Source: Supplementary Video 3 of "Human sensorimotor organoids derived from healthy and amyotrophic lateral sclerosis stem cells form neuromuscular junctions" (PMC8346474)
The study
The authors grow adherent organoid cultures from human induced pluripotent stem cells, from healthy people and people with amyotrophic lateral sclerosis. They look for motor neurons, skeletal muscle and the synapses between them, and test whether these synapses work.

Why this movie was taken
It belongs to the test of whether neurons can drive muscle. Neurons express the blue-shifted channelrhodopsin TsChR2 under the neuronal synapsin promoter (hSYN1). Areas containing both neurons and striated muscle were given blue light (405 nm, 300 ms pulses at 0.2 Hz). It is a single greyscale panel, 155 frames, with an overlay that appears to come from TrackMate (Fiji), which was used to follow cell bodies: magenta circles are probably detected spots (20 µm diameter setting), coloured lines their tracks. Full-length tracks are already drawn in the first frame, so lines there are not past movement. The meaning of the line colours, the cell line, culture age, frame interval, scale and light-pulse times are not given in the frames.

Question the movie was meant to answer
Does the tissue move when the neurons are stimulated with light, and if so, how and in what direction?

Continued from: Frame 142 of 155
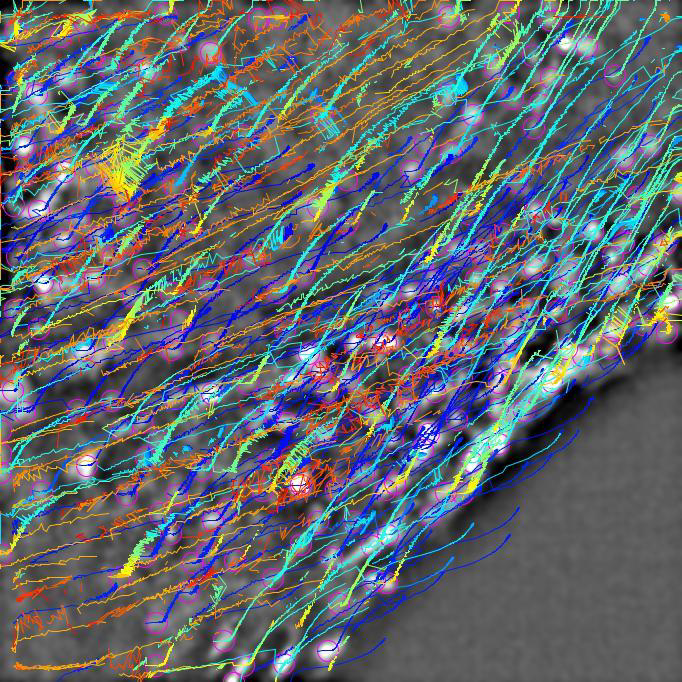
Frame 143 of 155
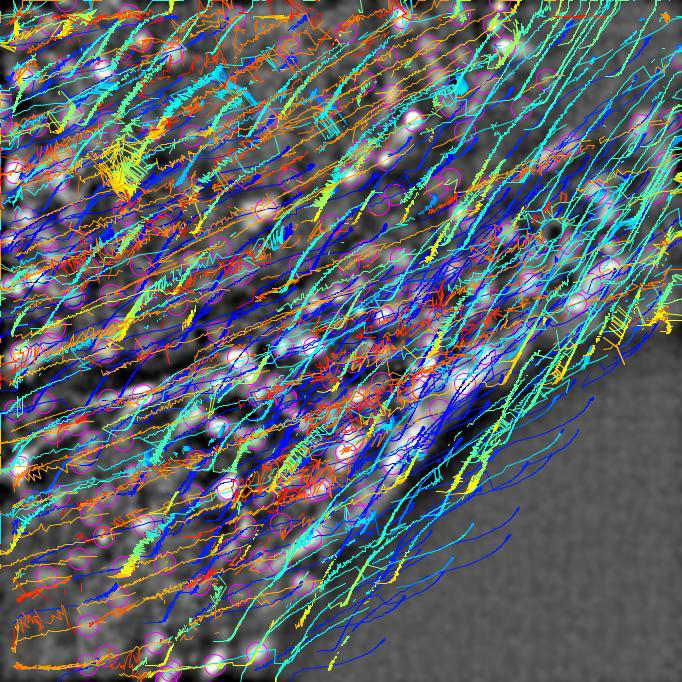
The tissue has been hauled a second time. In one frame, cells deep inside jump about two to three spot diameters, and those nearer the trailing end and free margin nearly four to just over four (roughly 40–90 µm overall if the 20 µm setting holds). The movement continues the earlier travel rather than recoiling, but with a stronger inward component, so the margin pulls back from the cell-free area. Because cells ahead move least, the patch shortens by about three to four per cent along its path, which a pure stage shift cannot do.

Like the first jump, this one was preceded by speeding-up, but over only about two frames after a long slow creep. Renewed muscle shortening could cause it, as could stick-slip, with another attachment failing under residual tension; a recording gap could exaggerate the speed.

The fixed dark structure is being uncovered as overlying cells leave, further favouring true slip over the dish.

A single release followed by settling no longer explains the whole movement. Repeated pulling is possible, but two jumps without pulse times cannot establish neuronal drive.

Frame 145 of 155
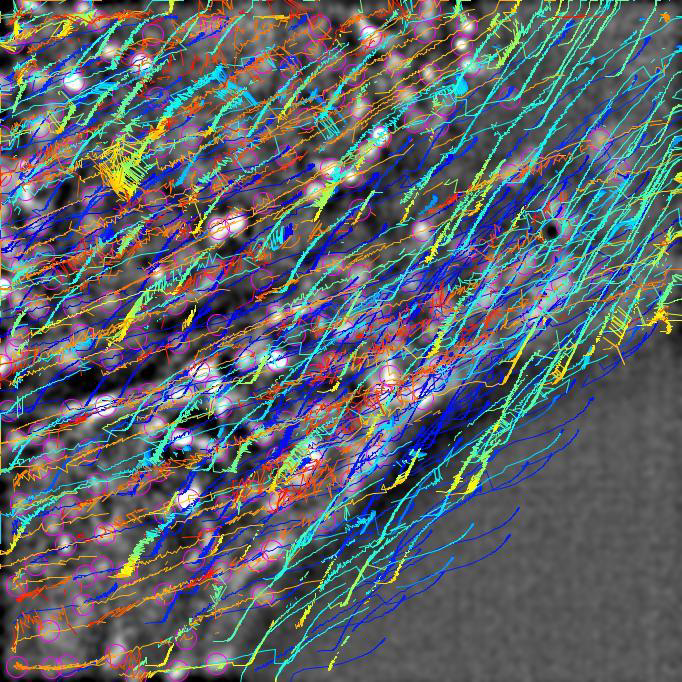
The second haul is already decaying into a tail, as the first did. Most cell bodies advance about 0.8–1.15 spot diameters in the first frame and 0.7–1 in the second (roughly 15–23 µm per frame if the 20 µm setting holds), against two to just over four in the jump. They keep moving forward with no recoil, so no contracting muscle has visibly relaxed.

The inward component persists and the margin keeps withdrawing from the cell-free area. Cells near the trailing end and margin still tend to outpace deep ones, so the patch continues to shorten slightly. Trailing marginal cells also blur and dim, probably because that tissue tilts or lifts through focus, while the dark structure they uncovered stays put. This suits tissue peeling off and slipping.

Two jumps with similar tails suggest one repeated mechanism. Stick-slip under residual tension would explain both without recoil. Brief twitches fit poorly, but a sustained contraction could hold this long, and contraction could trigger each slip. Neuronal drive stays unproven.

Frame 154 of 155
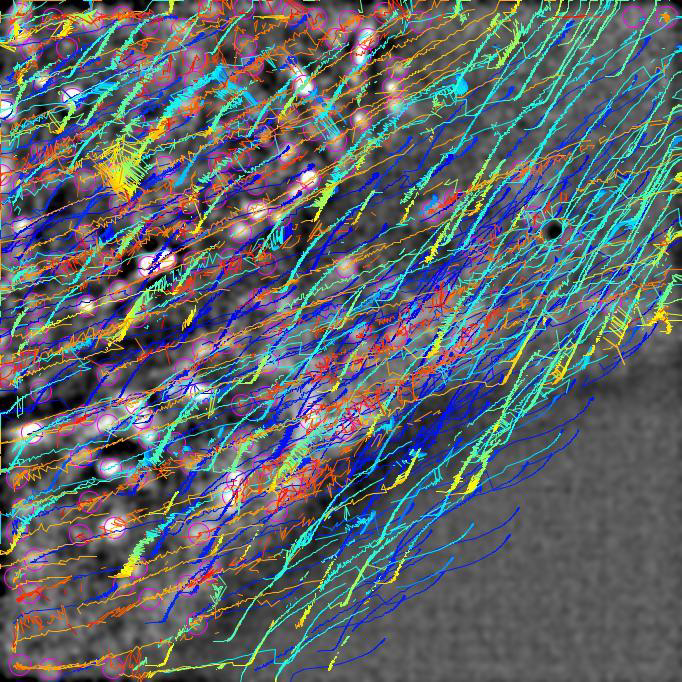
The tissue is still sliding one way as the second haul dies down. Cell bodies travel about 4 spot diameters in nine frames, slowing from roughly 14 to 6–7 µm per frame if the 20 µm setting holds, without pause or recoil. Most neighbours keep their order as the sheet moves along its edge and inward, but it still contracts slightly, by one to two per cent along its path in each half of the interval. The dark structure stays fixed as cell bodies leave the area around it, again suggesting slip over the dish.

The tail resembles the first: it is faster in absolute terms but fades by a similar or slightly smaller fraction. Viscoelastic settling after another adhesion failed could produce it, as could muscle still shortening against a load.

Missing recoil and missing repeated twitches cannot settle the cause, because the frame interval is unknown and the movie might cover only one or two 5 s pulse cycles. It shows large, stepwise, coordinated displacement, but without pulse times or an unstimulated control, neuronal drive is neither shown nor excluded.

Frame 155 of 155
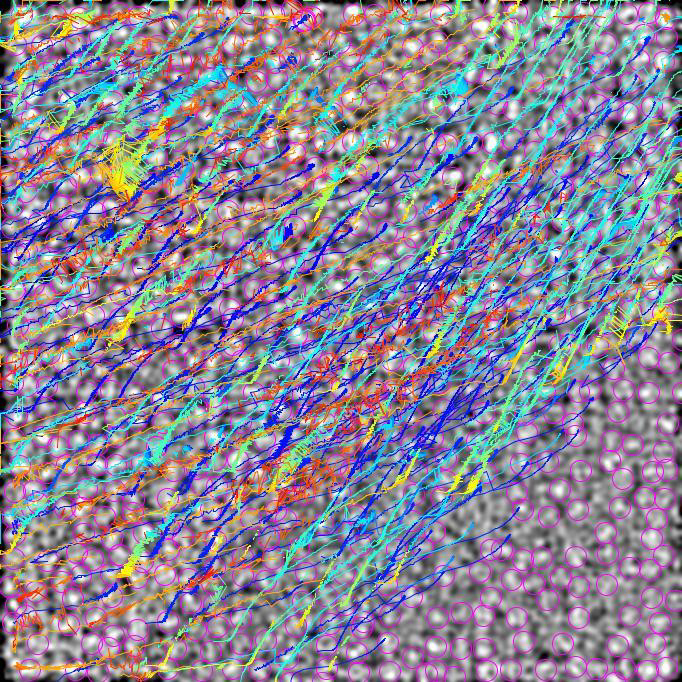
The tissue cannot be followed into this last frame, so its state at frame 154, still sliding one way without visible recoil, is the last usable observation. Cell bodies, the free margin and the fixed dark structure all vanish at once, and a fine, even grain with detected spots fills even the formerly cell-free area. Cells could not invade that space and lose all tissue organisation in one frame. This is most likely an image with little or no signal, its noise amplified by processing, and the circles there should not be counted as cells.

Whether the second haul was about to stop, recoil or continue therefore remains unknown. Over the readable frames, the sheet rests, then is hauled twice in broadly the same direction, along its edge and inward, each time with a slowing tail. Muscle contraction, stick-slip of tensioned tissue, or contraction triggering slip could all produce this. Without pulse times or an unstimulated control, the movie alone cannot assign it to the neurons.

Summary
In this human sensorimotor culture, light should open TsChR2 in neurons. Their transmitter would then make muscle contract, and attached cells would be carried passively. Times are frame numbers because the interval is unknown.

The tissue stayed nearly still until about frame 50, then was drawn along its free edge with smoothly increasing speed. At frame 70 cells jumped nearly three spot diameters (about 58 µm if the 20 µm setting holds), moving inward, away from the cell-free area, as well as along the edge. The motion decayed to a slow, steady creep by about frame 110. It sped up again over frames 140–142, and at frame 143 a second haul carried cells two to just over four diameters the same general way, with a tail through frame 154. In all, cells travelled roughly 400 µm. No recoil appeared. Frame 155 carries no usable image.

Cells kept much of their order, but the sheet sheared and shortened along its path, most strongly in the two jumps, so force crossed a connected, deformable tissue. Contraction, adhesion failure under tension, or contraction triggering slip could each explain this.

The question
Partly answered. The tissue clearly moves, collectively and in one general direction: along its free edge and inward. It does so in two surges, building over frames 50–70 and 140–143, each with a slowing tail. Frames 1–41 provide the resting reference. Unequal displacement of margin and deep cells, and a small structure that stays put while cells pass, argue against a stage shift.

The authors' title calls these optogenetically induced contractions, but the movie alone does not show that light-stimulated neurons caused them. Pulse times, frame interval, an unstimulated control and a neuromuscular block are all absent, and no relaxation is seen. In a similar human culture, each light pulse to the neurons was followed by contraction and curare abolished it (PMC10730704); that is the missing test here. The result is compatible with neuronal drive but does not demonstrate it.

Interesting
First, the large jumps lie 73 frames apart. If they followed consecutive 5 s pulses, frames would be about 70 ms apart and a 300 ms pulse would last about four frames. Each jump equals about five frames of travel at the surrounding speed, so frames may have been lost there. This is speculative, and movement began before each jump. Frame timestamps and light-trigger records would test it, as would changing pulse frequency or blocking nicotinic receptors.

Second, the sheet ratchets forward without recoil. In this study's separate contraction movie, pulls of about 110–140 µm do recoil, although a longer one holds first. The one-way travel here is about three times larger, which suggests slip as well as shortening; loss of attachment is known to limit contracting muscle cultures (PMC10730704). I am moderately confident of slip: the dark structure holds its place throughout and is hidden, then uncovered, as cells pass over it. Substrate beads, traction microscopy and longer recording after light-off would separate slip from sustained contraction.

Third, marginal and trailing cells often outpace deeper ones, perhaps because anchorage or muscle content differs. The shear is fairly certain, its cause is not. Strain maps combined with muscle, adhesion and synapse staining, or local illumination, could identify it.

